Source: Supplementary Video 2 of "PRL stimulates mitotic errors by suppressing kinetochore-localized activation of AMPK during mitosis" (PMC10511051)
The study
The authors induce expression of PRL3, a phosphatase often overexpressed in cancers, in cultured MDCK (dog kidney epithelial) cells and examine how the cells behave in media fixed at different pH values.

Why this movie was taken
It is part of the first description of PRL3-expressing cells in alkaline medium, to be compared with control cells. The cells are an MDCK-derived line that expresses GFP-PRL3 when doxycycline is added; they are filmed in medium fixed at pH 8.0 with doxycycline. That this file is the PRL3-expressing condition is taken from the text, as the caption gives only the video number. Left panel: phase contrast. Right panel: Hoechst fluorescence (blue), which marks DNA; GFP is not shown. Images were taken every 20 min for 24 h on a widefield microscope; the printed clock runs from 20 to 1440 min. The file has more frames than time points, so many frames repeat. No scale bar is visible in the frames supplied.

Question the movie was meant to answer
What happens to the cells and their DNA over 24 h under these conditions, including when cells enter division, and when does any change occur?

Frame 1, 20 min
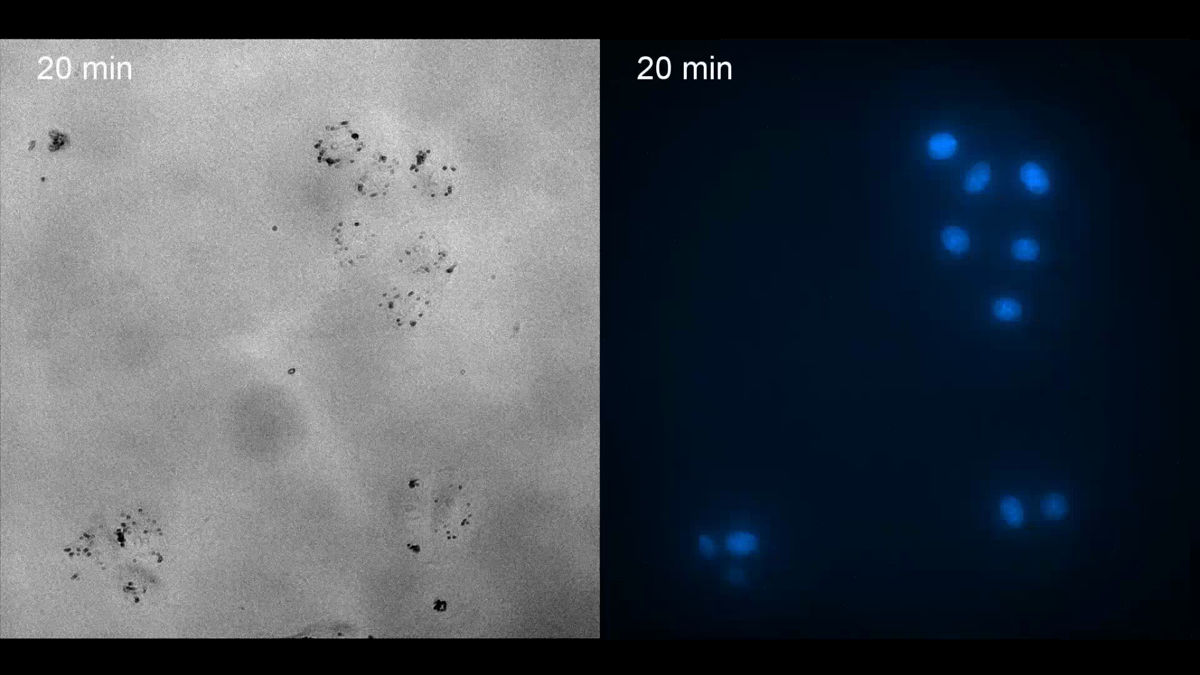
MDCK cells are kidney epithelial cells that grow as flat, adherent islands joined by cell-cell contacts. When one divides, it normally condenses its chromatin, rounds up, separates its chromosomes and spreads again as two daughters, all within roughly an hour or two. Doxycycline makes this line produce GFP-PRL3, a lipid-anchored phosphatase that in other work binds CNNM magnesium transporters (PMC5427921) and has been linked to lysosomal exocytosis. The medium is held at pH 8.0, above the usual 7.4 or so, so the cells must regulate their internal pH against an alkaline exterior. The experiment asks whether they survive and keep cycling with PRL3 on. GFP is not shown, so expression cannot be judged here.

At 20 min the cells appear intact and in interphase. Hoechst shows eleven nuclei in three small islands of six, three and two, mostly smooth ovals with diffuse, slightly mottled chromatin, and no metaphase plates, separating chromosomes or fragmented DNA. A fourth group is cut off by the field edge, where its granules show but its DNA is unreadable. None of the cells is rounded, but their edges barely show in phase contrast, so how far they have spread cannot be judged. Dark granules cluster around the nuclei, perhaps lysosomes or other vesicles, though they are unlabelled. Some nuclei are dimmer, which could reflect focus or dye uptake as easily as DNA content.

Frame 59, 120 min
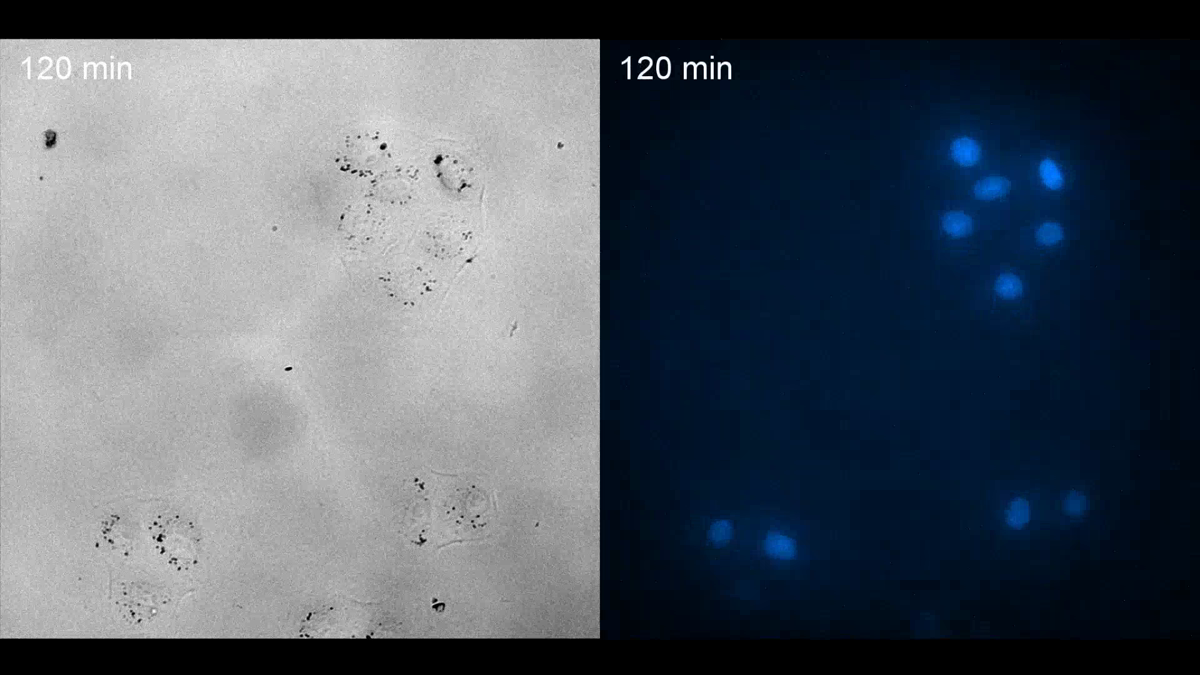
The cells stay in interphase and use this period to spread and shift within their islands, so pH 8.0 has not yet stopped their motility or visibly damaged their DNA. In the pair and the three-cell island, neighbouring nuclei move apart over 100 min, as expected if the cells are extending over the substrate while remaining together. In the six-cell island, two nuclei turn noticeably, probably because cytoskeletal forces rotate them or the cells reshape around them.

Thin outer margins and nuclear outlines are now visible in phase contrast. Spreading or firmer edges could contribute, but better focus may explain much of this. The granules stay around the nuclei. No cell rounds up, and Hoechst shows no condensed chromosomes or fragmentation; the third nucleus of the lower island is very faint, but its cell persists in phase contrast, so this is not evidence of DNA loss.

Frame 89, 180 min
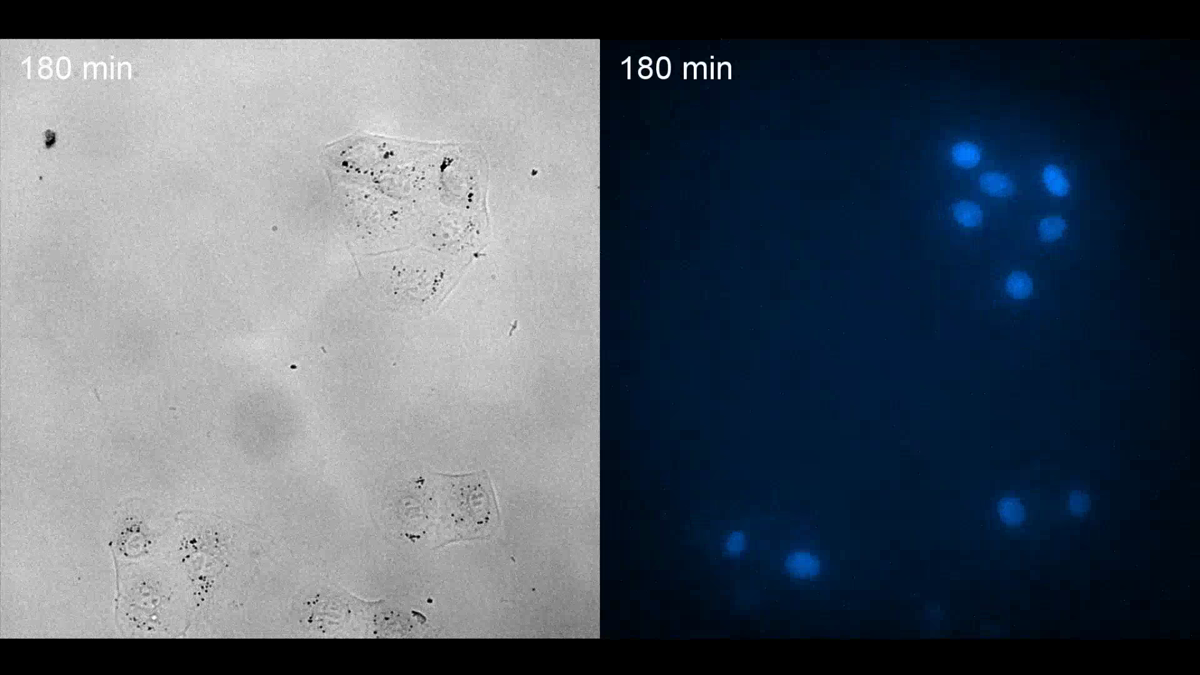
The cells remain in interphase and keep rearranging as connected epithelial islands. In the three-cell island, the two brighter nuclei shift steadily in the same direction and end slightly farther apart, so those cells are probably crawling and spreading together. The pair's nuclei also separate a little. In the six-cell island, nuclei on opposite sides move slightly closer, while a continuous outer margin and a boundary around the lowest cell become distinct. This could mean edges are thickening or contacts tightening, but a focus shift could do the same.

Hoechst shows no condensed chromosomes, and no cell rounds up. With so few cells and a cycle of most of a day, three hours without division is not yet evidence of arrest.

The fourth group at the field edge now shows at least two cells. Its nuclei are also very faint, so uneven illumination probably explains the dim nuclei better than DNA content.

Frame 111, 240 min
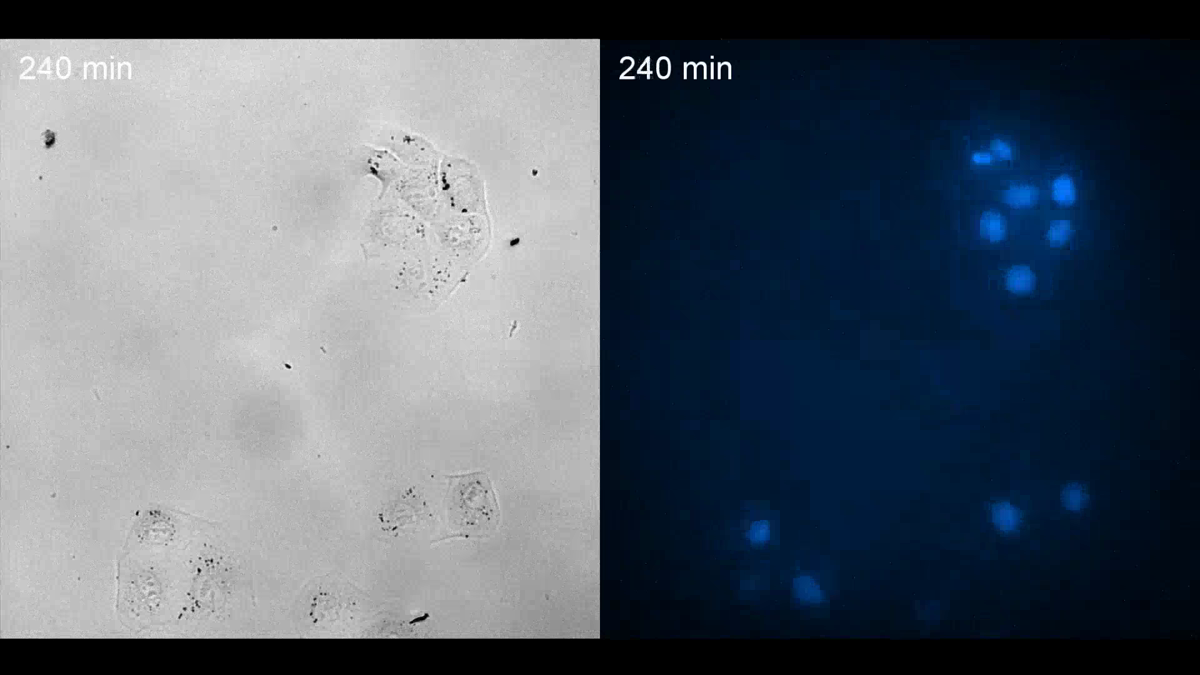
One cell at the upper outer edge of the six-cell island completes what looks like a normal mitosis, the first in this movie. Its nucleus was a bright oval in a flat cell at 180 min. By 200 min the cell has rounded up while still tethered to the island, and its chromatin forms a single compact bar, a metaphase plate seen edge-on. By 220 min two parallel bars have separated across the plate's axis and a furrow pinches the cell into two round daughters, as in late anaphase or telophase. By 240 min both daughters have flattened, carrying granules with them, and the island has seven nuclei. One new nucleus is still compact while the other looks larger and paler, perhaps from uneven decondensation or viewing angle.

So at least this cell could still enter mitosis, segregate its DNA and divide at pH 8.0. Nearby nuclei shift inward, probably because rounding released tension on that side. The other islands keep moving in interphase.

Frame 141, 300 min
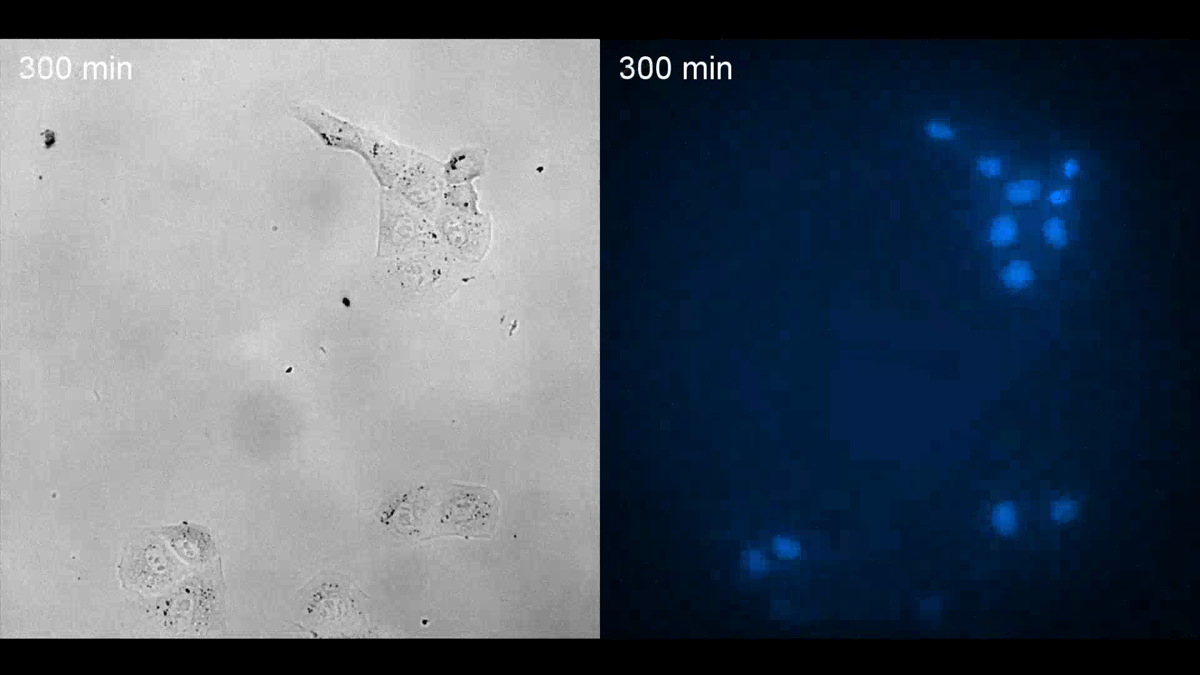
A second cell in the seven-nucleus island, on its outer edge, now divides about an hour after the first, so mitotic entry at pH 8.0 is not limited to one cell. Its nucleus is still a bright oval in a flat cell at 240 min. By 260 min the cell is refractile and lens-shaped, still anchored to its neighbours, with chromatin compacted into a short bar, probably a metaphase plate. By 280 min two compact DNA masses sit in two round daughters, and by 300 min both have flattened, giving eight nuclei. No lagging DNA is visible, though 20-min sampling could miss it. The close timing may mean the two mothers were recent sisters, but chance is possible.

The first division's daughters separate, and the outer one stretches into a long process away from the island while still attached, probably migrating over free substrate. In the three-cell island, the nuclei draw together while all three cells circulate the same way, turning by roughly 50 degrees in an hour, so coordinated crawling coupled by contacts acts along with any contraction. The pair tightens slightly, perhaps through contractile tension at its contacts.

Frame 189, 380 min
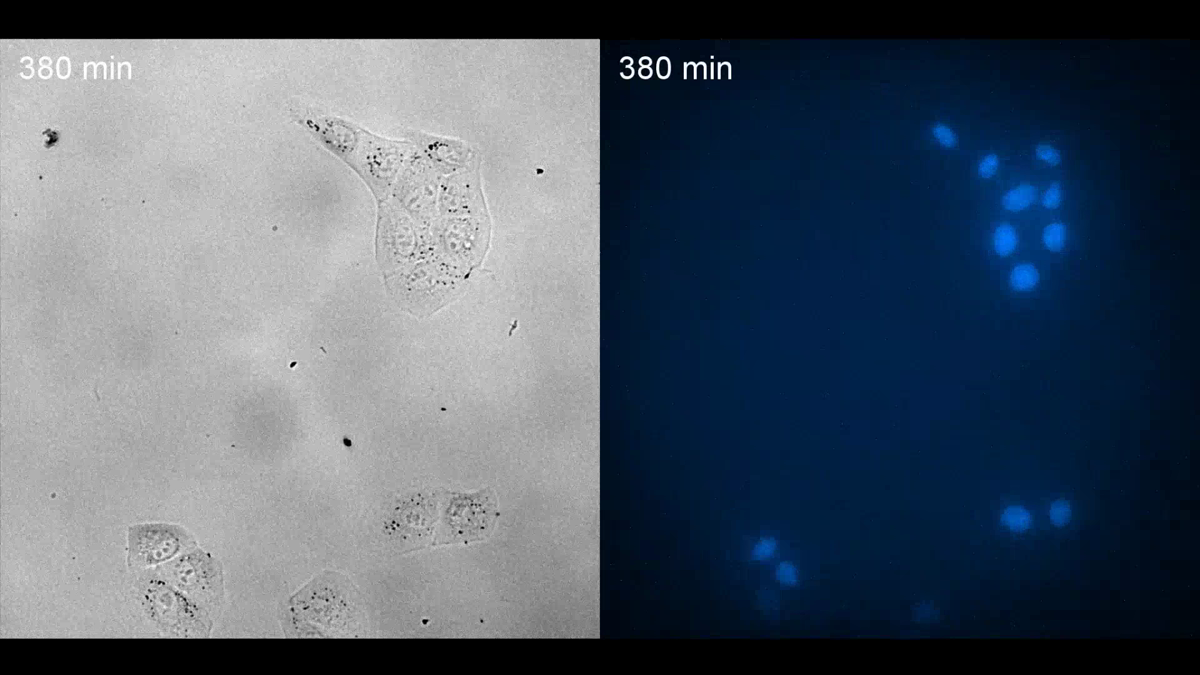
No cell enters mitosis in these 80 min. The second division's daughters instead finish returning to interphase: they spread, close the gap at the island's outer edge within about 40 min and rejoin a smooth, continuous margin. Their nuclei expand from compact masses into ovals as chromatin decondenses, though both remain smaller than their undivided neighbours' nuclei, as expected after division. The first division's outer daughter stops advancing; its tip stays nearly in place while the cell body broadens and its nucleus edges back, so it probably remains held by its neighbours.

The three-cell island keeps turning as a unit, by roughly another 45 degrees in the same direction as before. Confined MDCK groups rotate collectively in other work, and the rotation weakens when intercellular adhesion is reduced (discussed in PMC9943890), so coordinated crawling coupled by cell contacts is the likely process here. The pair's nuclei draw closer. Motility and cell–cell adhesion therefore persist at pH 8.0.

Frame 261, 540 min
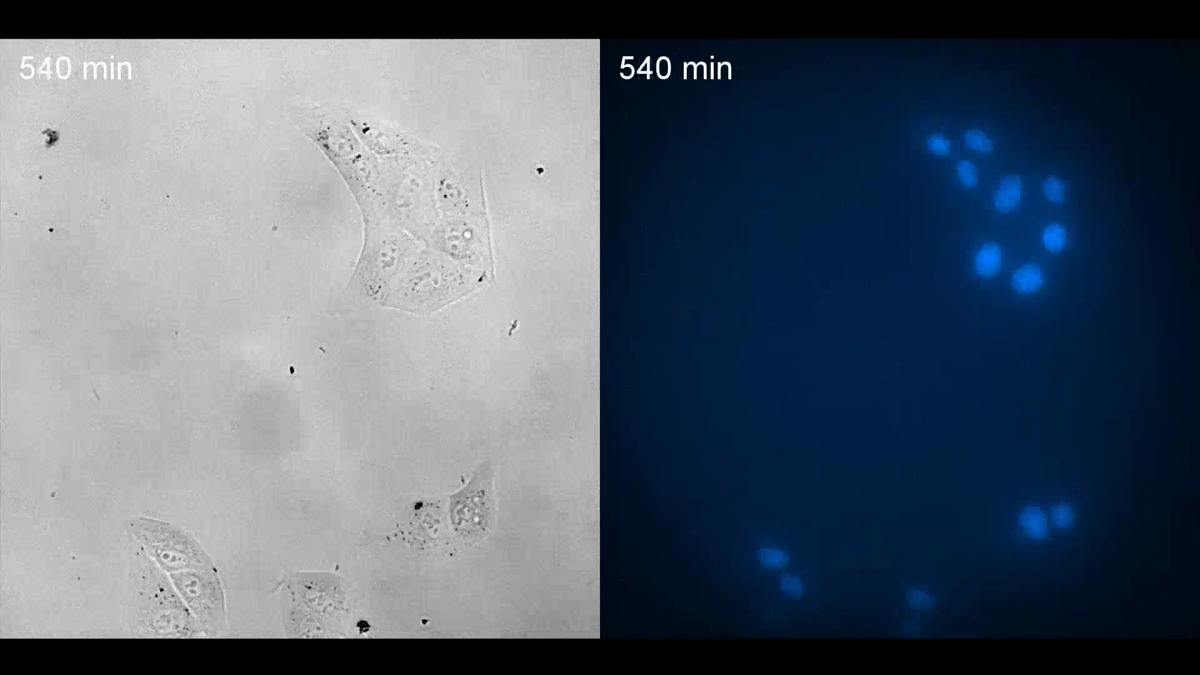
No cell divides in these 160 min. The upper island keeps eight interphase nuclei and instead rearranges into a wider, crescent-shaped sheet. The outer daughter of the second division stretches and crawls steadily along the upper margin to the first division's outer daughter. That cell's nucleus stays nearly in place while its sister's draws closer, so neighbours fill in around the former process rather than the cell breaking away. The lower cells spread outward, leaving a smooth concave margin on one side, probably under actomyosin tension.

The three-cell island lengthens, with sharper, straighter contacts, suggesting that adhesion persists. In the pair, the nuclei close up while one cell looks denser and pushes a tapered process beyond its former edge by 540 min, probably beginning to migrate away from its thin neighbour.

Dark granules become sparser, most clearly in the upper island. Exocytosis or dispersal could explain this, but so could focus. A few small clear spots appear beside nuclei in the pair's tapered cell and in one right-hand cell of the upper island, perhaps swollen vesicles. Hoechst shows no fragmentation, and a pause among recently divided cells need not mean arrest.

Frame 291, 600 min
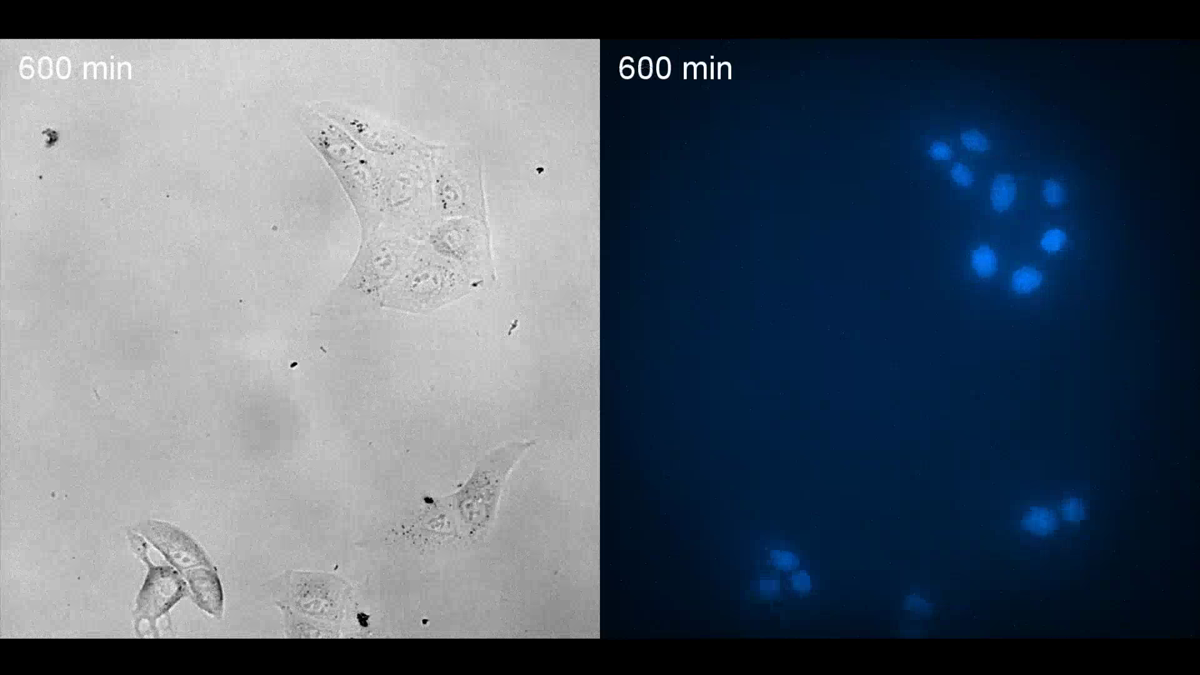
The three-cell island abruptly loses its spread form, the first clear sign of altered cell state. A notch opens between its lower two cells by 560 min and widens by 580 min. By 600 min the lower left cell has pulled into a dense body on thin tails, probably retraction fibres still held to the substrate, and a gap separates part of it from the upper cell. Its neighbours look denser too. Strong actomyosin contraction or weakening adhesion could cause this, so the straight contacts at 540 min may have reflected tension rather than stability. The lower cell's nucleus moves inward with its body and becomes easier to see, probably mostly by leaving the dim field edge. Its DNA is neither fragmented nor arranged as in mitosis, so this is not mitotic rounding; whether it leads to death is unknown.

In the pair, the tapered cell extends its process farther outward, and the nuclei separate slightly. The upper island keeps eight interphase nuclei and stays spread as a sheet, although one of its right-hand cells narrows to a denser, sharply bordered triangle by 600 min. The response therefore differs in strength between cells but may not be confined to the lower island.

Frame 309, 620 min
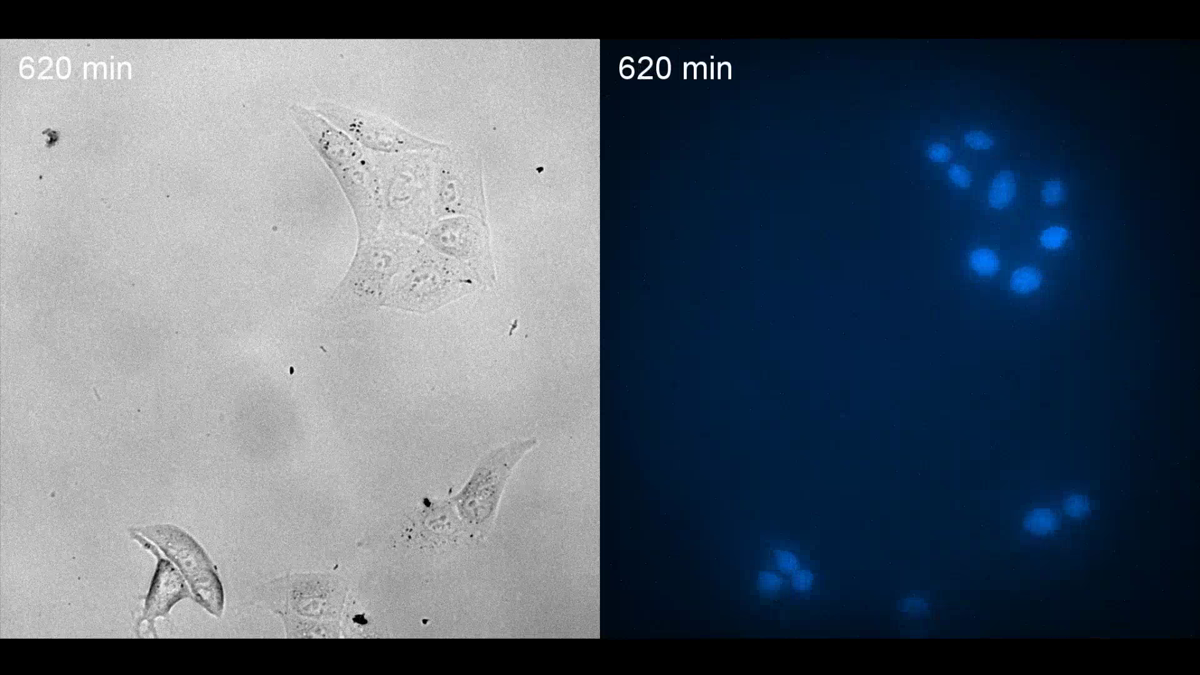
The three-cell island partly reseals instead of falling apart. The gap between the contracted lower left cell and the upper cell narrows to a thin seam within 20 min, and their bodies now lie close together. The lower left cell narrows further but keeps its tails on the substrate, and its nucleus stays beside the other two. Weakened cell–cell adhesion is therefore a less likely sole cause of the 600 min gap; contraction or loss of substrate hold, with contacts that can still re-form, fits better. All three cells remain compact and dense, so they have not recovered their spread form. Their nuclei are intact, with no mitotic figures or fragmentation.

In the pair, the tapered cell's nucleus moves a little farther outward while its tip stays almost fixed, probably because the cell body is being drawn toward an anchored process. The upper island keeps eight interphase nuclei with only small nuclear shifts and stays spread as a whole, but its narrowed right-hand cell remains compact, so strong compaction is still local while milder shape change has begun elsewhere.

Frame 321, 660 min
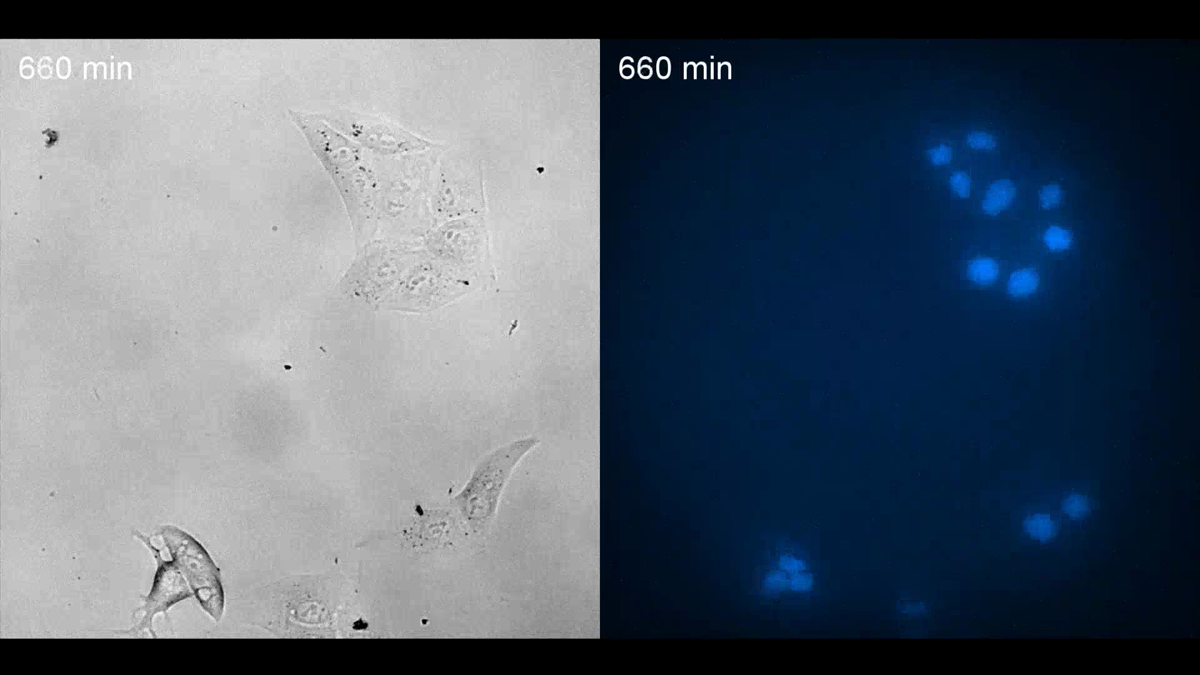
The three-cell island stays contracted, and its cells pack still more tightly: the upper and lower left nuclei move inward until all three nearly touch, while the thin tails still hold the substrate. Clear, rounded spaces now show in and between the dense bodies: two lie between the upper cell and a thin arm of the lower left cell, and another sits inside the lower right cell. They could be gaps where the seam is being pulled open again or fluid-filled vacuoles, and phase contrast cannot always separate these. If the first two are gaps, the resealing at 620 min was incomplete. The DNA is neither fragmented nor arranged as in mitosis, so neither death nor division is evident.

In the upper island, the lower left cell's nucleus moves away from its upper neighbour, and the smooth concave margin becomes kinked where the two cells meet, by 640–660 min. The cells are probably shifting their tension and footing without breaking contact. The large central nucleus tilts as neighbours shift. All eight nuclei remain in interphase, and the pair barely changes.

